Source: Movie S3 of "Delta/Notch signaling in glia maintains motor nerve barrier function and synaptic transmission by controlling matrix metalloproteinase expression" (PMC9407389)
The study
The authors use genetics in third-instar Drosophila larvae to ask what Delta/Notch signalling and the matrix metalloproteinase Mmp1 do in subperineurial glia, the glial layer that forms the barrier around peripheral nerves. One role of this barrier is to isolate axons from the high potassium of the larval hemolymph.

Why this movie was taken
It is one of four films of muscle contraction in different genotypes. This larva carries one mutant copy of mmp1 and expresses a control RNAi (against mCherry) in subperineurial glia with moody-GAL4; it is the control for the same background with Delta RNAi. Larvae were dissected in low-potassium HL3 saline, which was then replaced with high-potassium HL3. Single greyscale view of the larval preparation; no fluorescent marker is described. Stated capture is about 2.3 frames per second for 2 min, although the file has 373 frames, so exact timing is uncertain. No scale given.

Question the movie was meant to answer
Do the muscles of this preparation contract in high-potassium saline, and if so where, how fast and for how long?

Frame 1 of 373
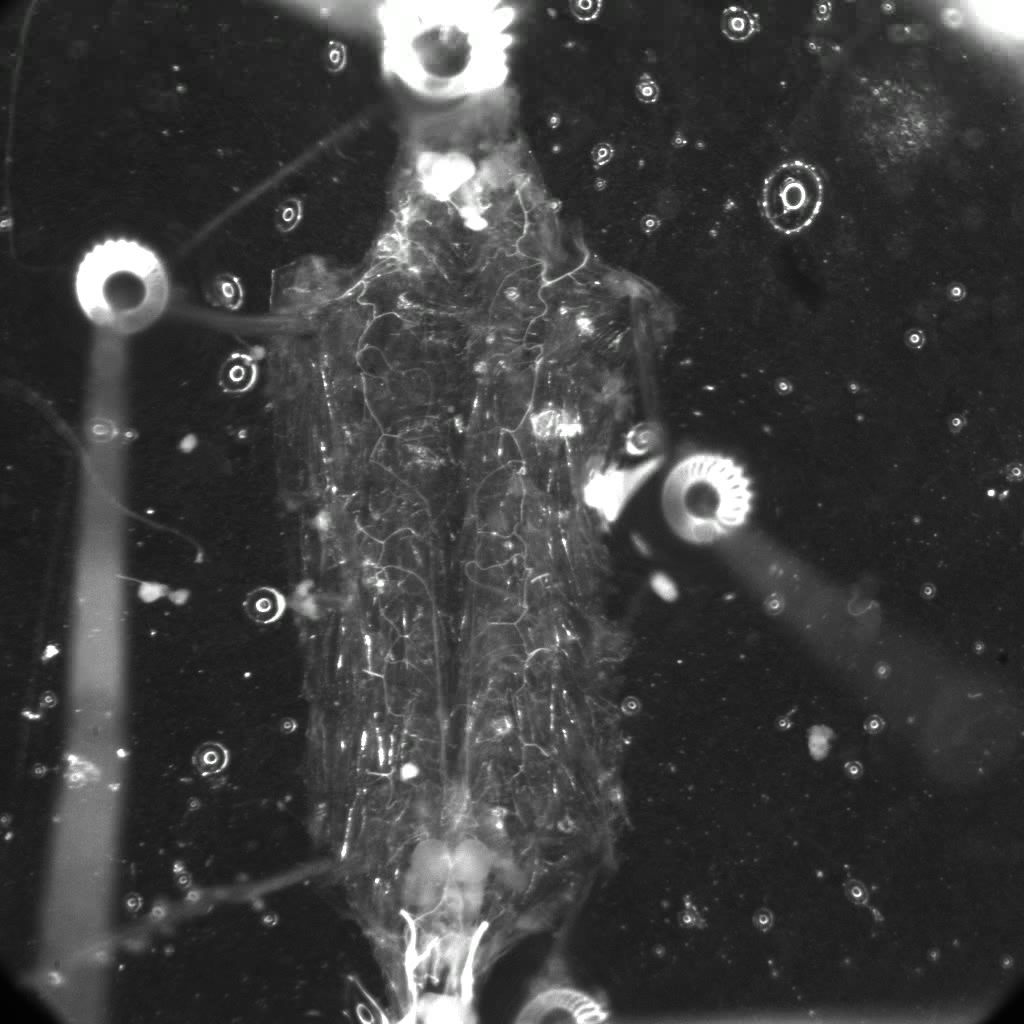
This is an opened larval body wall, a neuromuscular system still wired to its central nervous system. The paired brain lobes lie at the head end, and the ventral nerve cord points tailward from them, sending fine segmental nerves down the midline to the muscle fibres of each abdominal hemisegment. The bright branching tubes along both sides are probably air-filled tracheae, which scatter light strongly.

In the larva, motor axons fire, release glutamate at the neuromuscular junctions and shorten these fibres. Subperineurial glia, sealed by septate junctions, wrap each nerve and keep high-potassium hemolymph off the axons. The high-potassium saline tests that seal: if potassium reaches the axons, they should depolarise, perhaps firing in a burst before sodium channel inactivation silences them. An intact barrier should let motor drive continue. Potassium also bathes the muscles directly, so contraction alone does not prove nerve firing. Here the glia express only a control RNAi, with one mmp1 copy mutated, so the barrier is expected to work.

For now the body wall lies long and flat between its pins, with no obvious bunching of segments, consistent with relaxed or stretched muscle. One frame cannot show whether it is contracting, or whether high potassium has already reached it.

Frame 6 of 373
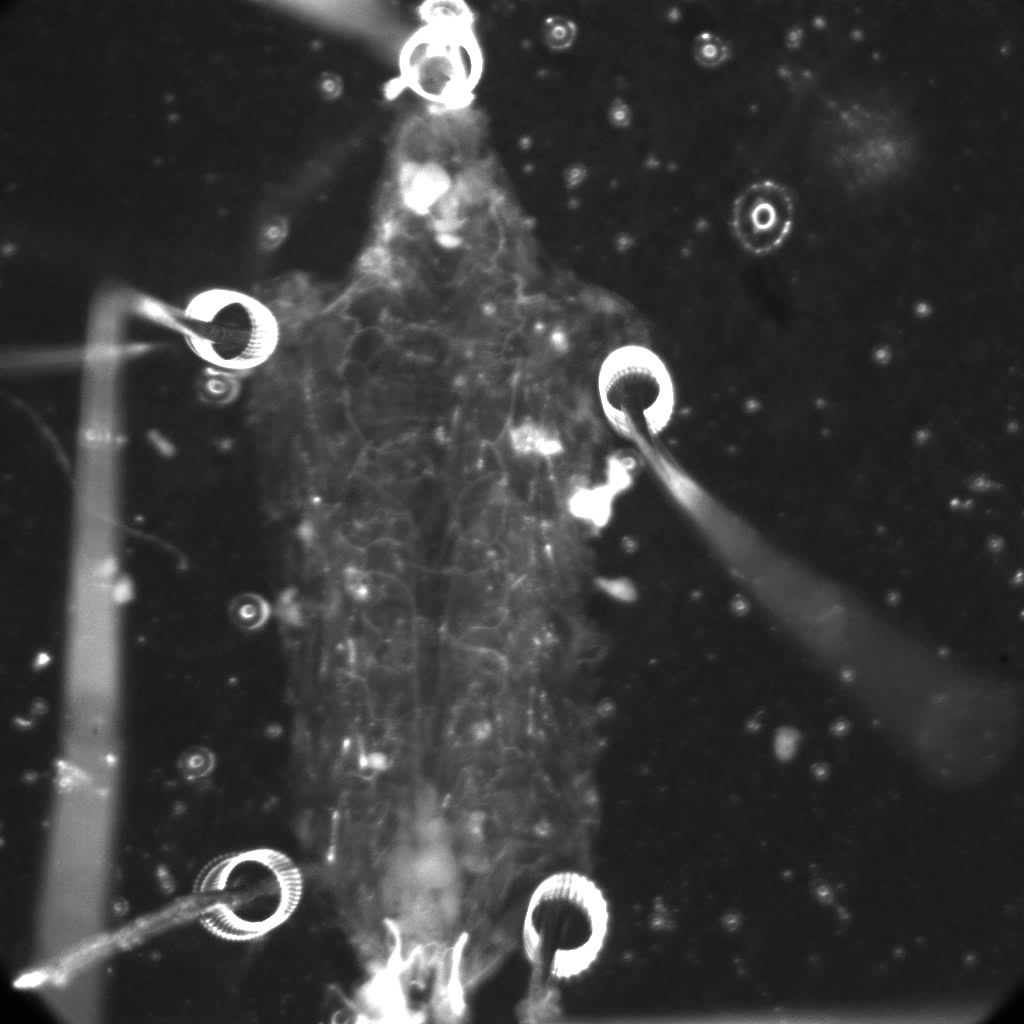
The neuromuscular system stays quiet through this interval, with no contraction visible. For the first four frames the body wall holds still, with no segment shortening and no wave passing along the muscles. That is under two seconds at the stated rate, too brief to show that the motor circuits are silent.

The abrupt change that follows is probably the saline being exchanged rather than a muscle response. Tissue, pins and the surrounding debris all shift or lose focus together, as a changing fluid level would cause. The distance from the head-end brain to the tail narrows by only a few percent, and specks lying off the animal draw together by a similar amount, so the muscle fibres need not have shortened.

If high potassium is now arriving, it should depolarise exposed muscle membrane directly, while intact subperineurial glia should delay its entry to the axons. The blur could hide small twitches, so neither effect can be judged yet.

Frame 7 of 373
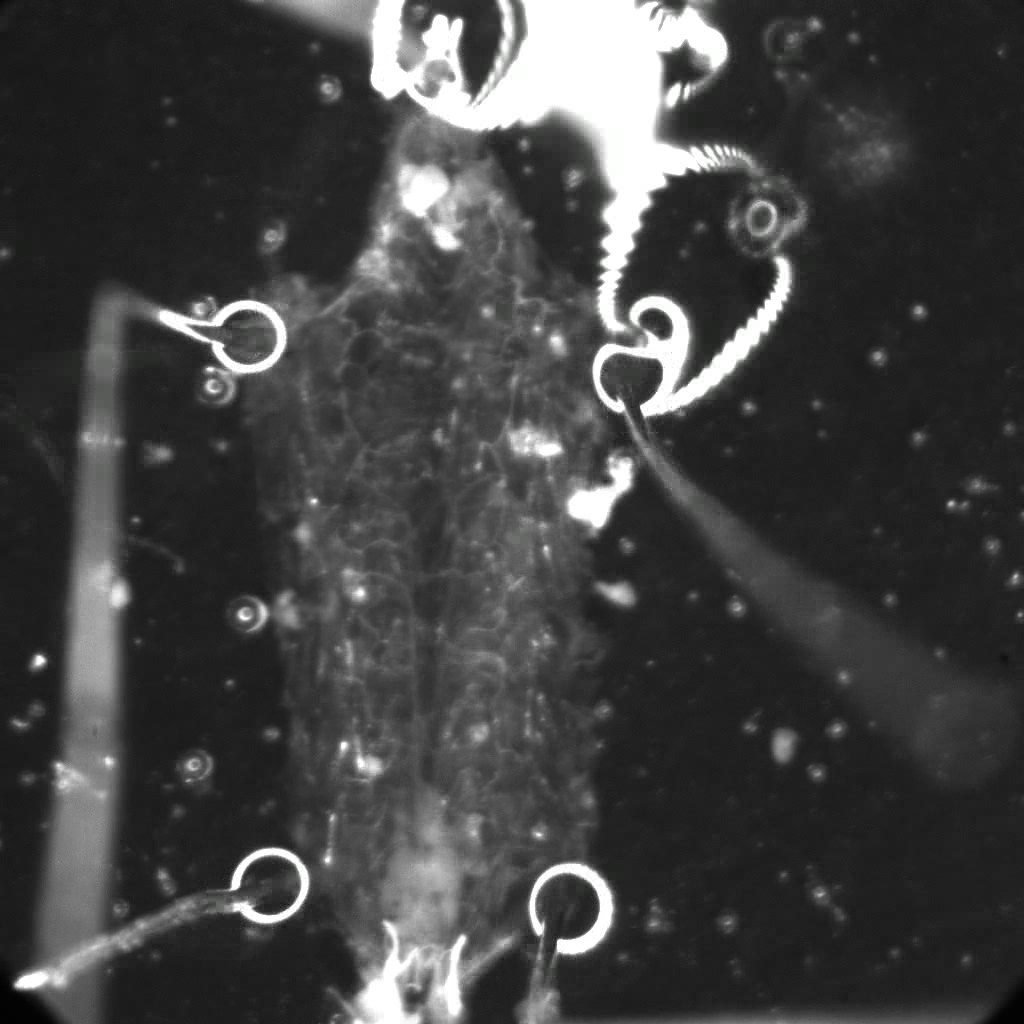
The muscles show no contraction over this single frame step, while the bath around them is clearly being disturbed. The bright curved edges at the tail end and beside one posterior pin, with the altered rings around all the pins, are light caught on a moving liquid surface. This supports the saline exchange proposed earlier, but cannot show whether low-potassium saline is leaving or high-potassium saline has arrived.

The bright posterior clump, mid-body landmarks and brain keep nearly the same spacing, so the fibres have not shortened measurably along the body. The posterior flank beside the glare is partly hidden, and a local twitch there could be missed. Less than half a second at the stated rate is also too short to test the glial barrier.

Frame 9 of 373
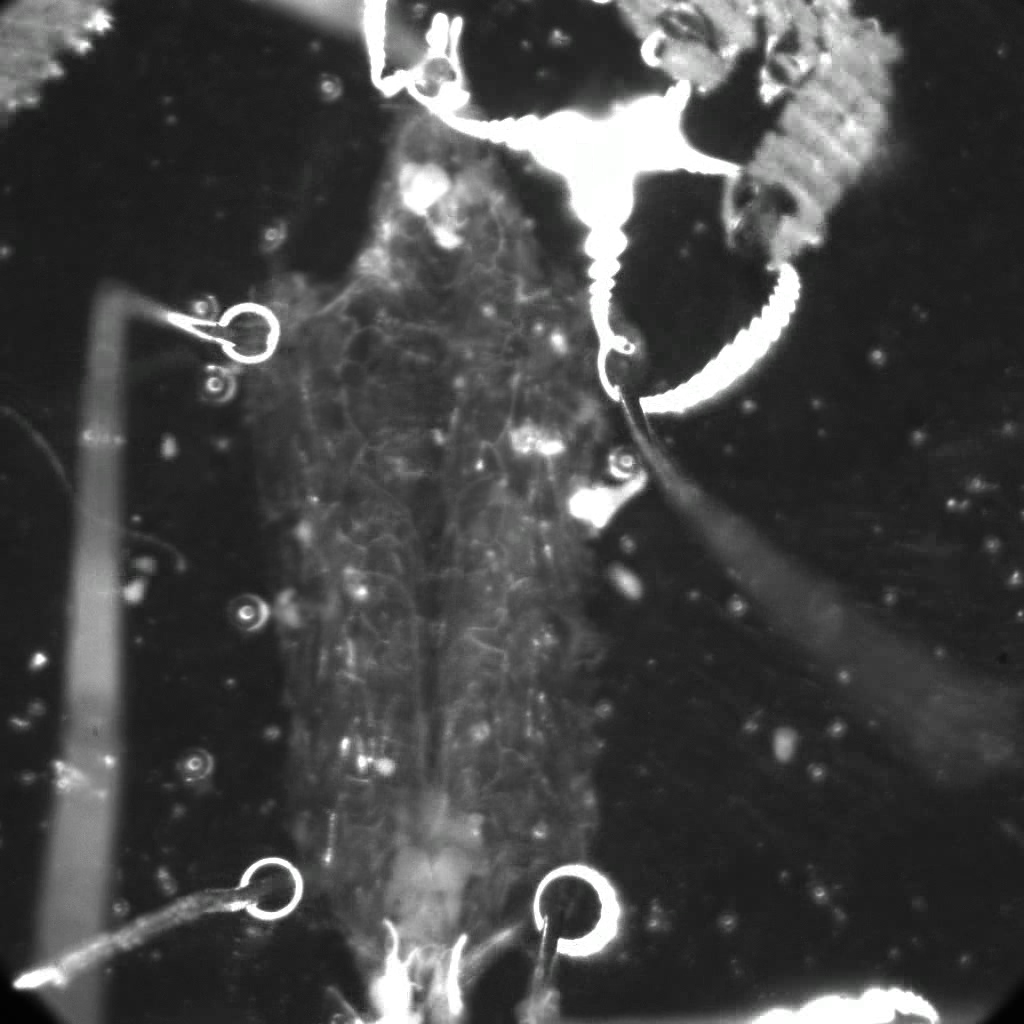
The body-wall muscles remain still over this interval, under a second at the stated rate: the posterior clump, mid-body landmarks and brain keep the same spacing, and the flanks neither draw in nor pucker. Loose material beside the flanks shifts while the anchored tissue does not, so the bath is moving around fibres that are not pulling. A few bright points in a hemisegment near the brain rearrange, but the fibres around them stay put, so I would not call that a twitch.

Textured patches opening at the margins and smaller rings around the pins on one side suggest the liquid film is thinning, probably because low-potassium saline is being withdrawn. If so, the muscle membrane and the glial sheaths have not yet met high potassium, and this stillness is a baseline rather than evidence of an intact barrier. It also suggests that removing fluid does not by itself trigger contraction.

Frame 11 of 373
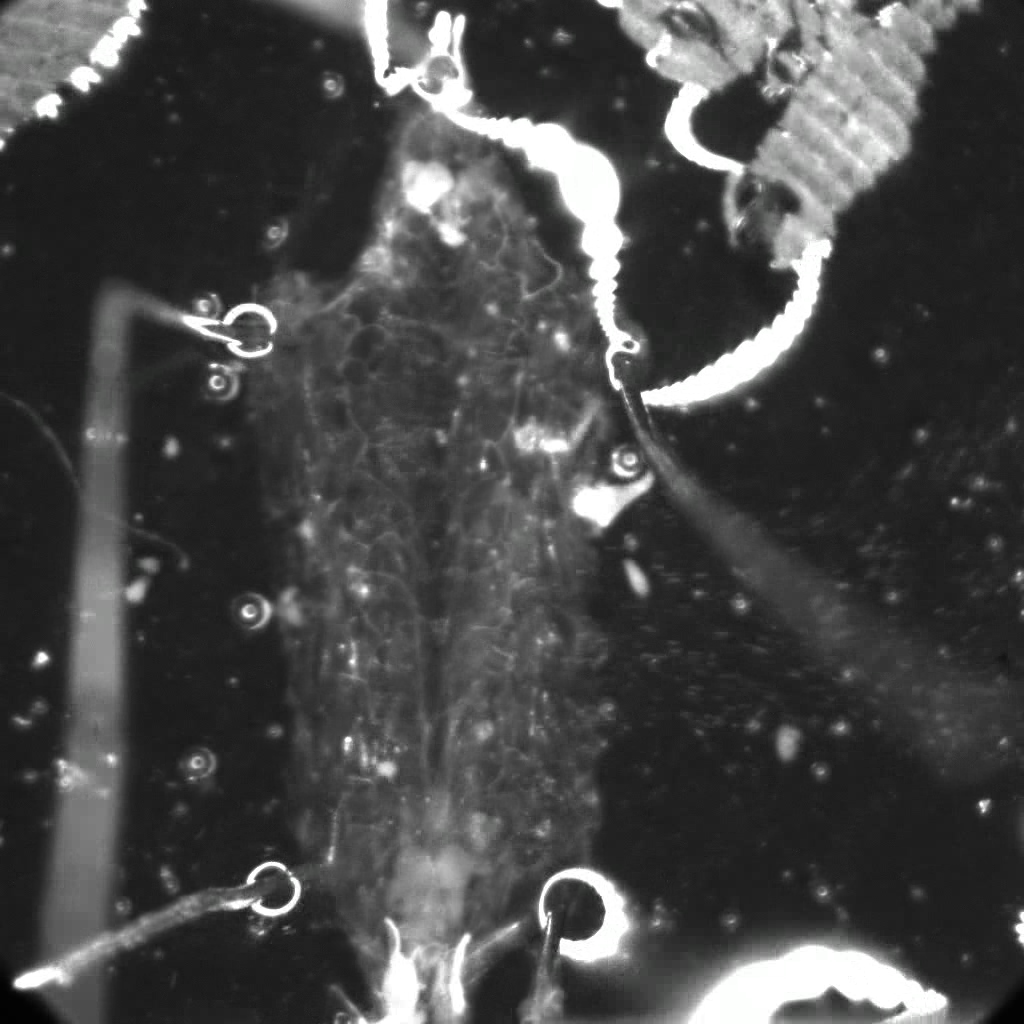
The body-wall muscles still show no contraction over these two frame steps, less than a second at the stated rate. The posterior clump, mid-body spots and brain keep their spacing, and the slight sideways drift is shared with the pins, so no fibre has shortened measurably. The glare has also drawn back from the posterior flank that was hard to judge earlier, and the tissue there shows no pucker or inward pull.

What moves is loosely held. On that flank a thin looped strand, probably a tracheal branch, comes into clearer view while neighbouring spots stay put, and a detached fragment beside the body turns. Fluid drag or changing optics at the surface explains this better than a twitch, which should pull neighbouring tissue too. Faint streaks in the bath on the same side suggest flowing saline, but its direction and potassium content are unknown. This remains exchange-period stillness, not a test of the glial barrier.

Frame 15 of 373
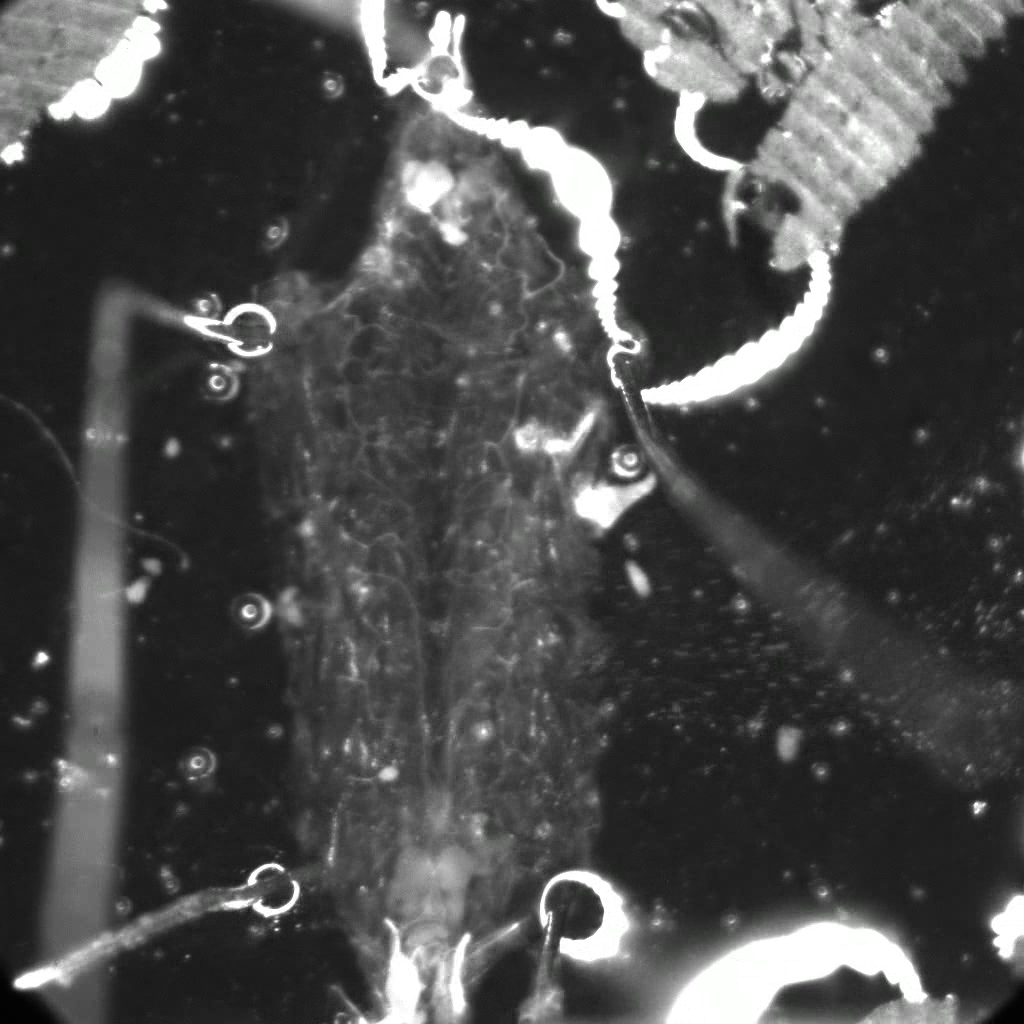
The body-wall muscles stay at rest for these four further frame steps, roughly 1.7 seconds at the stated rate. The posterior clump, mid-body spots and brain hold their spacing and neither flank draws inward, so no segment has shortened measurably. Fold lines at the head end and a thin strand beside the midline, probably a segmental nerve running back from the nerve cord, stand out more clearly, but without displacement of the surrounding tissue this looks like changing optics rather than tension. A bright speck in a hemisegment near the brain shifts slightly while neighbouring fibres stay put, so it is probably loose.

The bath beside the mid-body flank is still moving, but its suspended particles change from streaks to more point-like spots, suggesting that local flow is slowing. The textured marginal patches grow in some corners and draw back in another, so the thin film is probably redistributing, not simply draining as I suggested. Nothing shows that high potassium has reached muscle or nerve, so glial sealing remains untested.

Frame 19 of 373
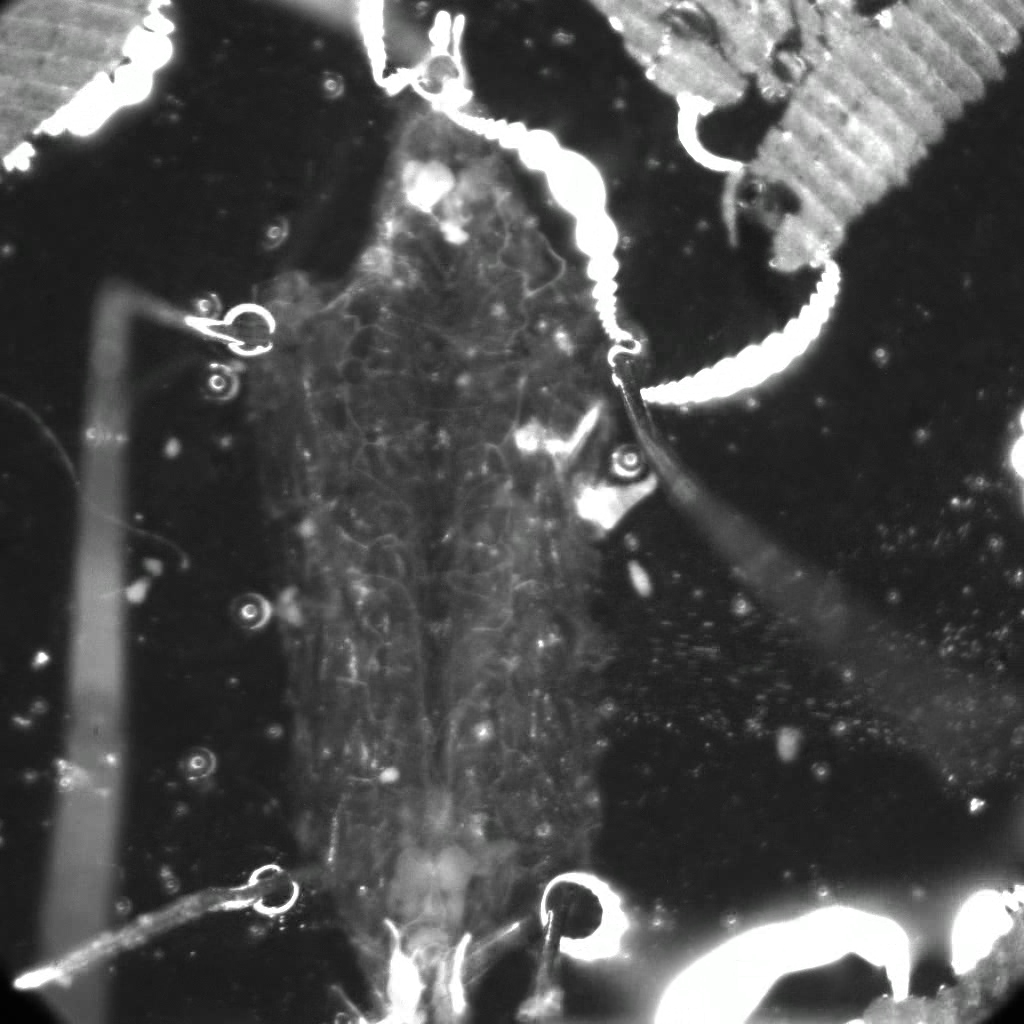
The body-wall muscles are still at rest over these four frame steps, about 1.7 seconds at the stated rate. The posterior clump, mid-body spots and brain hold their spacing, and both flanks keep their outline, including the one facing the moving fluid. The hemisegments near the brain that looked speckled earlier show no shortening either.

Fluid is still moving beside that flank, because suspended particles keep drawing short streaks there; my suggestion that local flow was slowing is not supported. The textured margins now spread in opposite corners, so net thinning of the saline film is again the likelier reading, probably because fluid is still being withdrawn. If so, the axons and muscle membranes still sit in residual low-potassium saline, and the fibres tolerate thinning and drag without visibly contracting. This extends the baseline, but says nothing yet about how well the subperineurial glia exclude potassium.

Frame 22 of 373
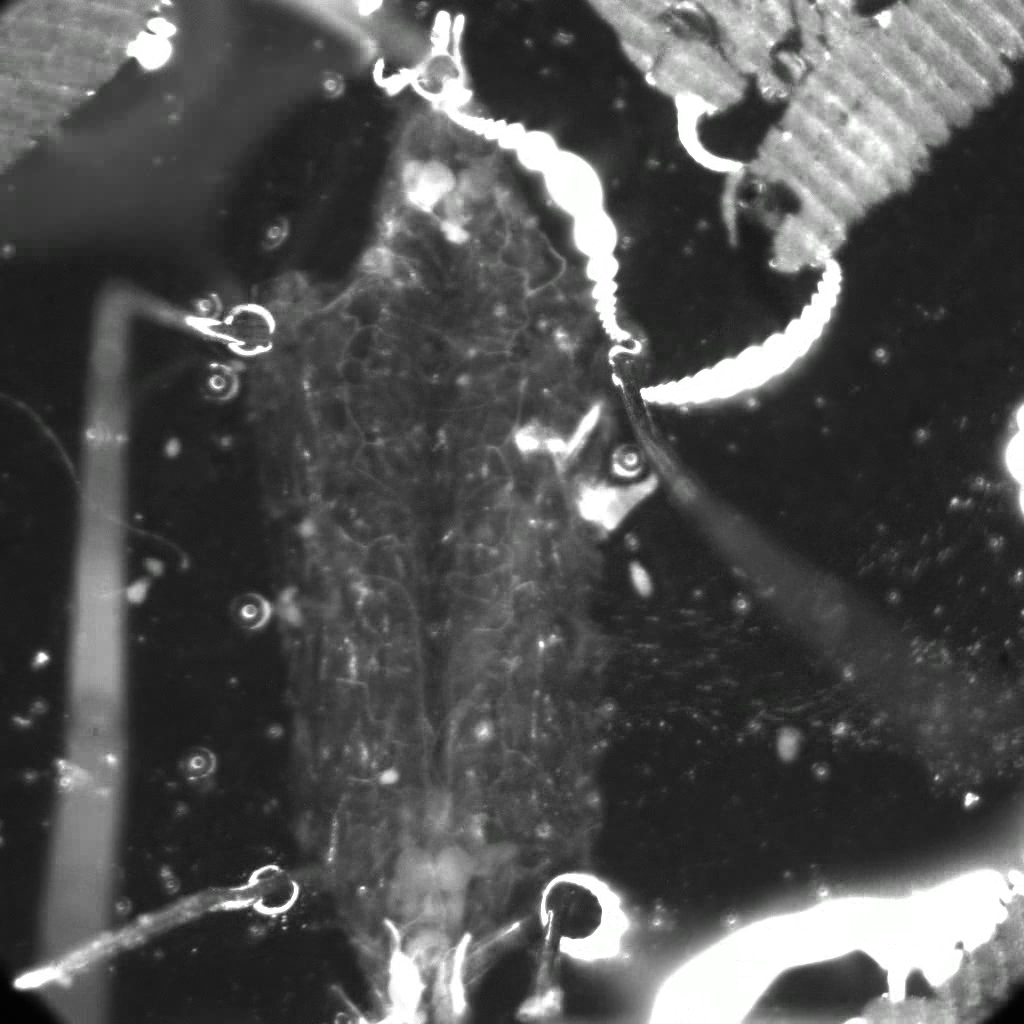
The body-wall muscles remain relaxed over these three frame steps, about 1.3 seconds at the stated rate. The posterior clump, mid-body spots and brain hold their spacing, both flanks keep their outline, and no hemisegment puckers or pulls on its neighbours.

The bath changes suddenly in the last step. A blurred grey shape appears beside the tail end, and the bright liquid edge in that corner largely disappears, after two steps in which it barely changed. This is probably a pipette or incoming fluid disturbing the surface, so high-potassium saline may be starting to arrive, although a withdrawal tool would look similar.

If it is arriving, the nearby posterior fibres could meet potassium first, and exposed muscle membrane should depolarise before axons behind an intact glial seal. No posterior fibre has shortened yet, but the shape is present in only one frame, so this stillness neither supports nor weakens the idea of a working barrier.

